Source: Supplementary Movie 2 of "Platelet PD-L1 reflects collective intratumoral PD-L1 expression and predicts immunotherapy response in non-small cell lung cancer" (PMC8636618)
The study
The authors co-incubate human platelets with human non-small cell lung cancer cell lines, and also examine platelets and tumour tissue from patients, to ask whether the immune-regulatory protein PD-L1 on platelets is related to the tumour.

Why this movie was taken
It is the close-up of two live-imaging movies made to look directly at platelets together with tumour cells. Unmodified A549 lung cancer cells are filmed with platelets added to the medium directly before imaging (ratio given as 1:1000). Single-panel, label-free phase contrast, 40x/0.95 objective; there is no fluorescent marker and PD-L1 is not visualised. Coloured lines are computer-drawn migration tracks, colour-coded by mean velocity; which colour means faster is not stated. Frames are 30 s apart; the printed clock runs from 00:00 to 41:00 min. No scale bar is shown.

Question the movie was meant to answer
How do platelets move and behave around tumour cells, and what kind of interaction, if any, takes place between them over time?

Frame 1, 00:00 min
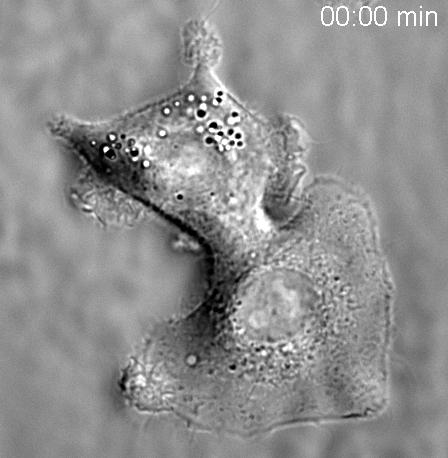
Two A549 cells, a lung adenocarcinoma line with features of alveolar type II cells, are sharing a substrate with freshly added human platelets. Platelets are anucleate fragments about 2–3 µm across. Elsewhere, their integrins and P-selectin are known to let activated platelets bind tumour cells, and they can then spread, release granules or exchange membrane proteins. Tumour cells meanwhile crawl by pushing out actin-rich lamellipodia and pulling in their rear. The experiment asks whether platelets merely drift past or make lasting contact; PD-L1 itself cannot be seen.

At time zero the lower cell is well spread, its thin lamella surrounding a clear nucleus with nucleoli and a collar of perinuclear organelles. The upper cell is thicker and drawn into tapered processes, and it abuts or overlaps its neighbour at a narrow waist. Ruffled, thin sheets at its flanks, and a ruffled corner on the lower cell, suggest active membrane.

The upper cell also carries clusters of round, refractile bodies. Judged against the nucleus, they are roughly 1–2 µm wide, so they are probably lipid droplets or vesicles, though platelets lying on the cell cannot be excluded; their bright or dark look may only reflect focal height. No track is drawn yet, so no platelet can be named confidently, and no interaction is established.

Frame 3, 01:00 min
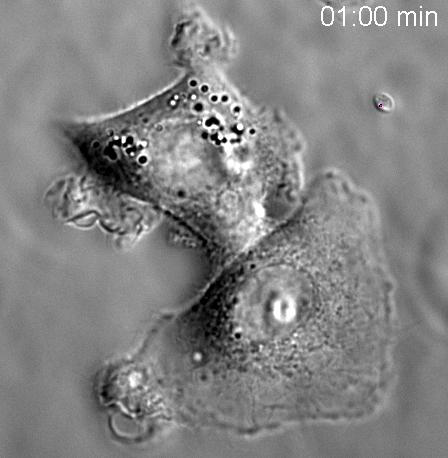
A platelet has now come into focus near the tumour cells but is not touching them. An oval body well beyond the upper cell's right flank, absent 30 s earlier, carries the first track mark. It probably sank from the medium; a single position can show neither settling nor migration. It is clearly larger than the round bodies in the upper cell, which keep their clusters while shuffling, so those are more likely lipid droplets or vesicles than platelets. A compact, bright, slit-centred body also appears over the lower cell's nucleus. It is untracked, but it far outshines the faint nucleoli in the same frame, so a platelet above or on the cell is likelier than a refocused nucleolus.

Meanwhile both A549 cells extend their ruffles, with the upper cell's tip and left flank fanning outward in folded sheets. The lower cell's ruffled corner throws out a rounded loop, either a curling ruffle or a bleb. Because ruffling was present from the start, before any visible contact, it probably reflects intrinsic actin-driven membrane activity, though soluble platelet factors cannot be excluded.

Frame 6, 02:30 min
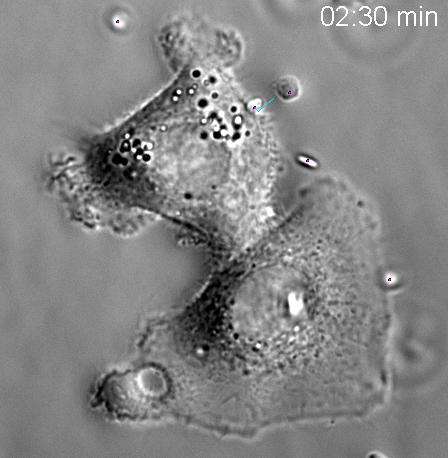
Platelets are now sinking onto the tumour cells, and one appears to be caught. It reaches the upper cell's right shoulder by an inward step of about 4 µm, then moves less than 1 µm over the next 30 s, while defocused rings mark others still suspended. Slowing at the membrane suggests early adhesion, perhaps through integrins or P-selectin, though simple resting is possible. Another platelet repeatedly appears at the lower cell's outer edge, but without a joined track it may not be the same one. The free platelet seen at 01:00 left within 30 s. The bright body over the lower nucleus vanished, then reappeared slightly displaced, favouring passing platelets over a nucleolus.

The lower cell's loop folds inward at 01:30 and becomes a round, clear compartment inside the corner by 02:00, so it was probably a ruffle closing into a macropinosome, a gulp of medium, rather than a bleb. The upper cell withdraws its right-flank ruffle, which need not be a response to the platelet.

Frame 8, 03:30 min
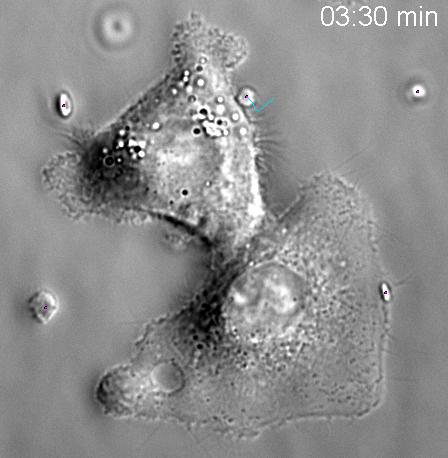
The platelet at the upper cell's shoulder has stayed with the cell as its membrane retreats, which strengthens the case for adhesion over simple resting. Between 02:30 and 03:30 the cell's right margin draws inward, and the platelet shifts a short way inward and toward the cell tip, still at the edge. Fine threads spanning the vacated strip are probably retraction fibres, membrane tethers held by remaining substrate adhesions, although a focal change at 03:30 also makes them easier to see.

Other platelets make only brief visits: one at the upper tip and another on the lower cell's inner flank appear at 03:00 and are gone by 03:30. Several look slit-like, as discoid platelets do edge-on, suggesting they have not yet spread or fully activated.

The lower cell's clear compartment moves inward from the corner, as a macropinosome should. Its nucleoli brighten with refocusing at 03:30, chiefly as a curved band that has kept its place in the nucleus; this differs from the compact bodies that came and went there, so passing platelets remain the better reading of those.

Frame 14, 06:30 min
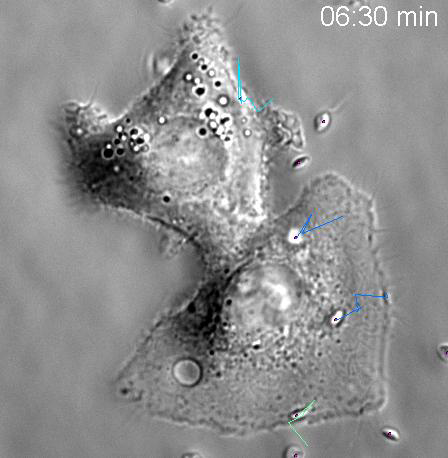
Platelets are now lingering on the lower tumour cell rather than just visiting, which suggests weak tethering. One crosses its outer edge at about 04:30 and works inward over the lamella; two others, over the upper lobe and lower margin, step back and forth yet stay on or beside the cell, while platelets off the cells change between frames. The larger steps, roughly 6–7 µm in 30 s scaled to the nucleus, are too fast for actin retrograde flow, so loose rolling or drift is likelier. Linking of different platelets remains possible. They keep slim, discoid profiles, with no visible spreading.

The upper cell probably did not keep its shoulder platelet. At 04:00 a ring-like platelet still sits outside the margin, but from about 05:00 the tracked body is only droplet-sized and lies at or inside the membrane, so the track has probably passed to a lipid droplet; a platelet settled edge-on cannot be excluded. A new ruffle grows from that cell's right flank from about 05:00, before any further platelet nears it, so intrinsic actin activity remains plausible.

The lower cell's ruffled corner flattens, while its macropinosome persists as a rounded, separate vacuole, supporting completed closure.

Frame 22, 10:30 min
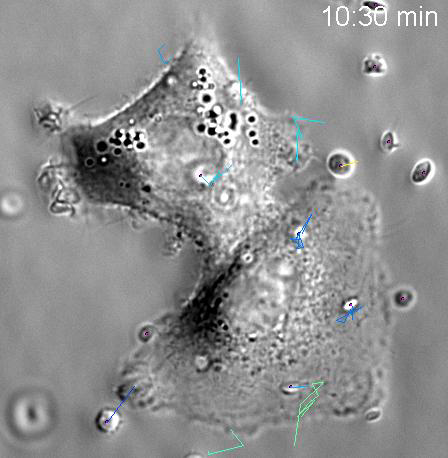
Several platelets are now held on the tumour cells. Two keep to small, knotted paths over the lower cell, and a third, over the upper cell's body by 07:30, stays near the nucleus to 10:30, while platelets off the cells keep changing. Such confinement favours tethering with Brownian jiggle over rolling, although settling on a sticky surface could look similar. The bound platelets still show no clear spreading; one free platelet has a knobbly outline, perhaps early activation.

The lower cell's macropinosome begins to shrink after 06:30, reaching about half its diameter (roughly 5 to 2.5 µm) while shifting about 3 µm toward the nucleus. In macrophages, macropinosomes condense by losing sodium, chloride and water, which then eases membrane budding (PMC9203271), so this gulp is probably maturing.

The upper cell broadens its right flank into the gap between the cells and raises new ruffles on its left by 10:00, away from any visibly attached platelet. At its shoulder the track now sits on a plainly dark, droplet-like body within the cell, so no platelet is held there; another nearby track follows the right-flank ruffle.

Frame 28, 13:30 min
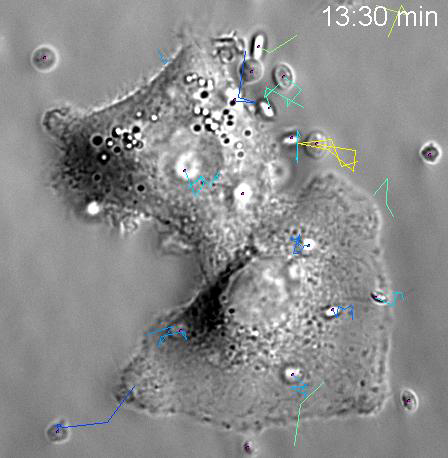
Platelets are now collecting beside the upper tumour cell's right flank and tip, which were almost free of them at 10:30. Three line up there by 12:00 and more follow; one slim platelet probably keeps its place against the membrane, while those farther out reshuffle. Local tethering, perhaps with weak platelet-platelet contacts, could explain this, but so could local settling from the medium. Their profiles, some round and some slit-like, fit tumbling discs, with no clear spreading or tight aggregate.

The lower cell now holds four confined platelets: a new one reaches its inner flank at about 11:00 and stays on the thin lamella there. Another lingers just outside its outer edge until 13:00, then steps onto the lamella, suggesting capture. Bare substrate captures one too: a platelet settles well outside the lower cell at 11:00, stays put, and has a pointed, irregular outline by 12:30, perhaps early activation.

Only part of the upper cell's push into the gap was temporary. Its right-flank ruffle collapses by 12:00, leaving thin threads, probably retraction fibres, but the flank behind stays a few micrometres farther out than at 06:30. Its large left-side ruffles also fold down. The retreat begins before platelets gather, so they need not have caused it; a tip ruffle by 13:30 appears after they arrive, but that order alone does not show stimulation.

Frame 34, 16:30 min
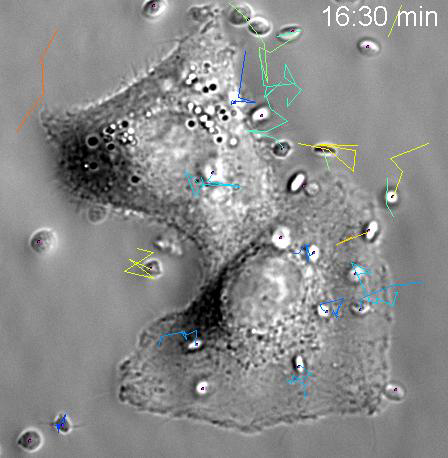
Platelets are now accumulating on the lower tumour cell, which carries about nine instead of roughly five, most arriving from 15:30. The platelet captured at the outer edge appears to work inward, and a second follows it across the lamella. On the opposite side, the inner-flank platelet also moves about 2 µm closer to the nucleus. The longer-held platelets wobble and flip between round and slit-like, suggesting few, flexible attachments and no clear spreading. Continued settling from the medium probably adds to the rise.

On bare substrate, another platelet has stayed put since 11:00 and by 16:30 shows fine spikes, probably filopodia, a sign of activation. Prolonged confinement is therefore not unique to tumour cells.

The upper cell pushes its tip steadily outward as a ruffled protrusion, while its lower-left ruffles subside; both are ongoing actin turnover with no evident platelet trigger. Along its flank the group of platelets has largely dispersed by 15:00 and later arrivals replace it, so exchange fits better than lasting tethering there. The track over its nucleus now jumps between bright bodies and a droplet, so that platelet's long residence is also uncertain.

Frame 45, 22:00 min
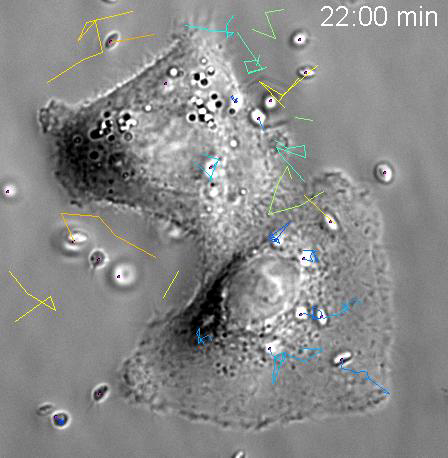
Some platelets on the lower tumour cell are now being gathered inward, so membrane transport may be joining passive tethering. The platelet at its outer corner steps onto the lamella by 18:30, then creeps toward the nucleus, still slim and wobbling. Scaled to the nucleus, its net speed is about 1.7 µm per minute, close to actin retrograde flow measured in other cells, about 2.5 µm per minute on HeLa protrusions (PMC2518865), and to beads carried rearward on fibroblast lamellipodia (PMC5299216); biased rolling is possible. Another platelet's track also leads inward, to join those beside the nucleus. From the opposite side, the inner-flank platelet moves about 3 µm nearer the nucleus by 19:30 before fading into the thick perinuclear region. Convergence from two sides cannot be a shift of the whole cell. Other platelets leave the lamella, so binding is selective or reversible.

At the upper cell's right flank, rippled membrane appears around a lingering dark platelet by 19:00, and its outline then fades. Ruffle overlap, early engulfment or platelet spreading could explain this; departure is also possible, since its track jumps to another body.

The platelet on bare substrate stays fixed but loses its visible spikes by about 20:00, so activation there is less certain.

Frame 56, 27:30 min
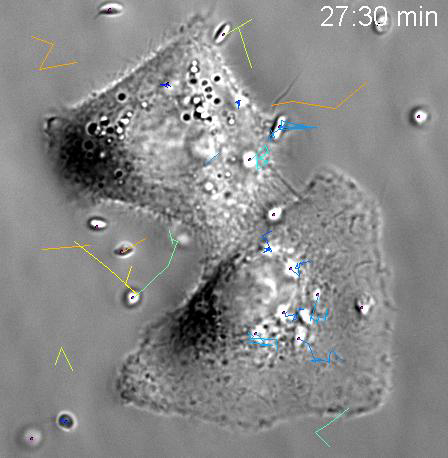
The lower tumour cell is concentrating its bound platelets beside its nucleus, which strengthens the idea that its membrane carries them inward. The platelet that entered at the outer corner continues from mid-lamella to the perinuclear group, about 8–9 µm at roughly 1.5–2 µm per minute, while the others edge the same way and the cell's outer margin barely moves. Retrograde flow dragging bound receptors would give this shared direction; free diffusion would not. The nucleus drifts only about 1 µm that way, so whole-cell-body movement explains little of this platelet's shift, though more of its neighbours'. The platelets remain compact, with no sign of uptake, and others still visit the lamella and leave.

The upper cell pulls its right flank back from its neighbour by 24:00, leaving taut threads, probably retraction fibres, across the gap. Platelets reach this margin by 22:00–23:00, and one body stays just inside it from about 24:30, suggesting tethering there too. At the shoulder, dark, branching folds rise among visiting platelets from 25:00 to 26:30 and are gone by 27:00; a ruffle is likeliest, but a platelet changing shape is possible, and nothing shows engulfment. The substrate-bound platelet remains fixed, so adhesion alone is not tumour-specific; sustained inward transport is seen only on the cell.

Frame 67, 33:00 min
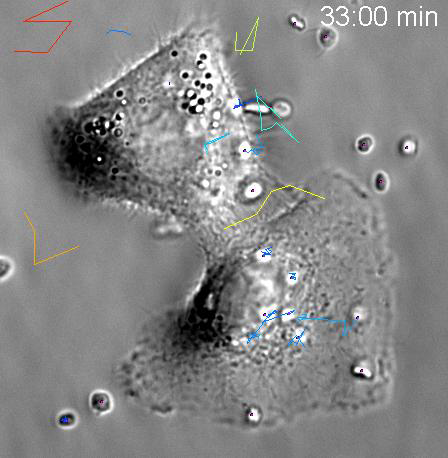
The lower cell's inward transport now seems to reach its end point: platelets already beside the nucleus mostly jiggle in small knots, with only short further shifts over the nucleus. Flow-driven cargo would be expected to stall where lamellar flow dies out, but thicker cell topography could also hold them. They stay compact, with no visible uptake or spreading. New platelets occupy the outer lamella by 33:00. Platelets lie on the mid-lamella at 31:00, 32:00 and 33:00, but none is there at 31:30, so successive visitors are likelier than one bound platelet escaping the inward flow. A track's jump to them from the perinuclear group is probably a linking error.

The upper cell draws in its right flank, mostly after 30:00, leaving fine, fanned threads, probably retraction fibres. A bright body just inside this edge moves slightly inward with it, consistent with an attached platelet, whereas the platelet lingering outside is no longer distinguishable there by 32:00. A small group at the waist at 30:00 disperses by 31:00, and two platelets touching at the flank at 33:00 are too recent to call an aggregate.

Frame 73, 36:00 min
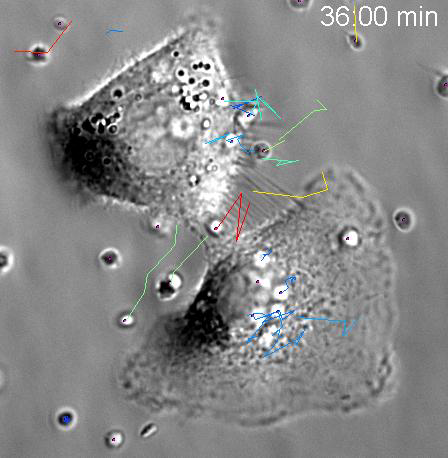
The upper tumour cell is retracting its right flank, and the platelet attached there is going with it. The margin draws inward at roughly 1 µm per minute, leaving straight, parallel threads toward the lower cell, probably retraction fibres still anchored by old adhesions. The bright body just inside the edge moves inward about 5 µm over the three minutes, much as the nearby margin does, supporting a platelet bound to moving membrane or cortex. A slim platelet also lingers at the shoulder, turning without clear spreading, although its identity is uncertain by 36:00. The pair touching at 33:00 had separated by 33:30, so it was no stable aggregate.

The lower cell loses its outer-lamella platelets by 34:30, and a new one lands by 36:00, but it keeps its perinuclear group, which shifts slightly and tightens. Contact on the lamella is therefore often brief, while retention beside the nucleus lasts. Another platelet drifts steadily away from the waist. The substrate-bound one stays fixed; ragged platelets, perhaps activated, lie against it at 33:30 and 35:00 but leave within 30 s, so no aggregate forms there either. No uptake is evident.

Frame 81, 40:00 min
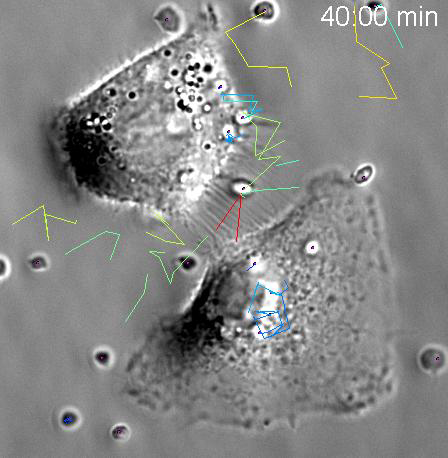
The upper tumour cell is still drawing back from its neighbour and is carrying a small platelet load with it. Its right flank and lower end retreat steadily, widening the fan of parallel threads into a broad array that spans to the lower cell, while a bright, thickened band builds behind the margin, probably membrane and cortex piling up as actomyosin contracts against old adhesions. Two bright bodies just inside the flank persist and shift slightly inward and tipward, as bound platelets would, though a droplet cannot be excluded for the one nearer the tip.

The lower cell packs its perinuclear platelets closer, so separate bodies now partly merge beside the nucleus. Continued inward traction could crowd them, perhaps adding platelet-platelet contact, but overlap in height could mimic an aggregate. Tracks hopping among these neighbours probably swap identities. No uptake is visible.

Elsewhere exchange continues: platelets visit the lamella, and one holds its place over the threads from 37:00 to 38:00 but is gone by 38:30, with another there at 40:00. The shoulder empties and refills, so platelets there turn over rather than stay.

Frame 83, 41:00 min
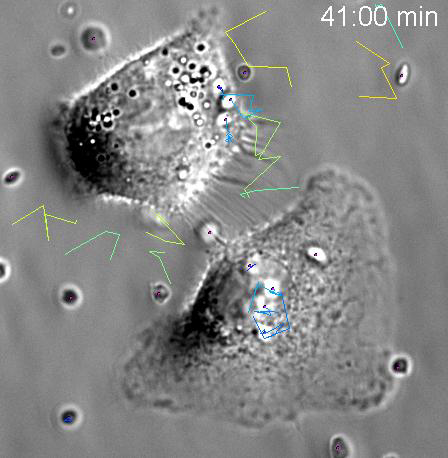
The upper tumour cell ends the movie with three bodies drawn close together along its retracting right flank. A body that reached the margin at 40:00 moves inward and tipward in two similar steps, roughly 4 µm in total, while a second just inside moves tipward and a third nearby hardly shifts. This travel is several times faster than the flank's retreat of about 1 µm per minute over the preceding minutes, so contracting membrane alone does not explain it; a newly arrived platelet rolling or drifting along the edge fits as well, and two steps cannot separate these. The threads behind them thicken and bend near the margin, as retraction fibres do when tension drops or membrane folds.

The lower cell's perinuclear group, which had partly merged, now resolves into separate bodies, still closely packed; this favours overlap in height over growing platelet–platelet contact. Over the gap, a platelet defocuses by 40:30 and is gone by 41:00, as expected of a weak contact.

As the movie ends, brief visits still coexist with a few lasting, movable attachments. Neither engulfment nor clear spreading is visible, and protein transfer cannot be judged here.

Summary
Platelets sank from the medium and met two A549 cells whose membranes were already ruffling at 00:00, before any visible contact. Early encounters were brief (01:00–04:30). Platelets then began to linger on the lower cell by 06:30, and about nine lay on it by 16:30. From about 18:30 to 27:30, one crept from its outer lamella toward the nucleus at roughly 1.5–2 µm per minute, scaled to the nucleus; between 13:30 and 19:30 another approached the nucleus from the opposite side. Actin retrograde flow dragging bound receptors could explain this convergence, though biased rolling may contribute. A perinuclear group then stayed to 41:00, while other platelets came and went on the lamella.

The upper cell retracted its right flank at about 1 µm per minute, mainly after 30:00, leaving probable retraction fibres toward its neighbour. A bright body at that edge, probably a platelet, moved with it. The lower cell also closed a probable macropinosome by about 02:00, which shrank to half its diameter between 06:30 and 10:30. Neither clear platelet spreading nor engulfment was evident.

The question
The movie answers partly. Platelets off the cells mostly make large, irregular moves and soon leave, as drifting particles would; many visits to the cells are equally short. A minority stay on the tumour cells with small, confined tracks, and some move with the cell: inward on the lower cell (16:30–33:00) and with the retracting flank of the upper cell (33:00–36:00). That supports direct, lasting but selective or reversible adhesion. It does not show active platelet migration toward tumour cells, the receptors involved, or PD-L1 transfer. Adhesion is not tumour-specific: one platelet stays fixed on bare substrate (11:00–41:00), and in the wider-field companion movie roughly a quarter of the platelets on bare substrate stay fixed through the last ten minutes. What the cell adds here is directed movement and accumulation: by 16:30 it carries about nine, where the wider field's later substrate density predicts about three for its area. Swapped track identities limit individual residence times, and neither movie has platelets without adhesion or cells without platelets as a control.

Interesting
1. The lower cell gathers platelets beside its nucleus from two sides (13:30–33:00). It could be concentrating bound receptors, lengthening contact for exchange. The speed is close to that of particles carried by retrograde flow in other cells (PMC2518865, PMC5299216). Confidence is fairly good for inward movement, low for mechanism. Compare platelets with inert and integrin-ligand beads while imaging labelled actin, then block actin flow or integrins.

2. The upper cell retracts while carrying a probable platelet (33:00–36:00). Three bodies lie close together by 41:00, but one had only just arrived and moved faster than the margin, so contraction need not have gathered them. Platelet contact might promote retraction; the movie cannot test this, and early flank retreats preceded platelet gathering there. Retraction is clear, carriage moderately certain, causation unsupported. Label platelets, compare platelet-free controls and inhibit myosin II.

3. The lower cell's corner closes a large, clear vacuole that moves inward and shrinks to about half its diameter (02:00–10:30). Macropinocytosis could let tumour cells sample platelet-released factors in the medium. Identity is fairly likely, any platelet link speculative. Test with fluorescent dextran, with and without platelets or their releasate, and with a macropinocytosis inhibitor.

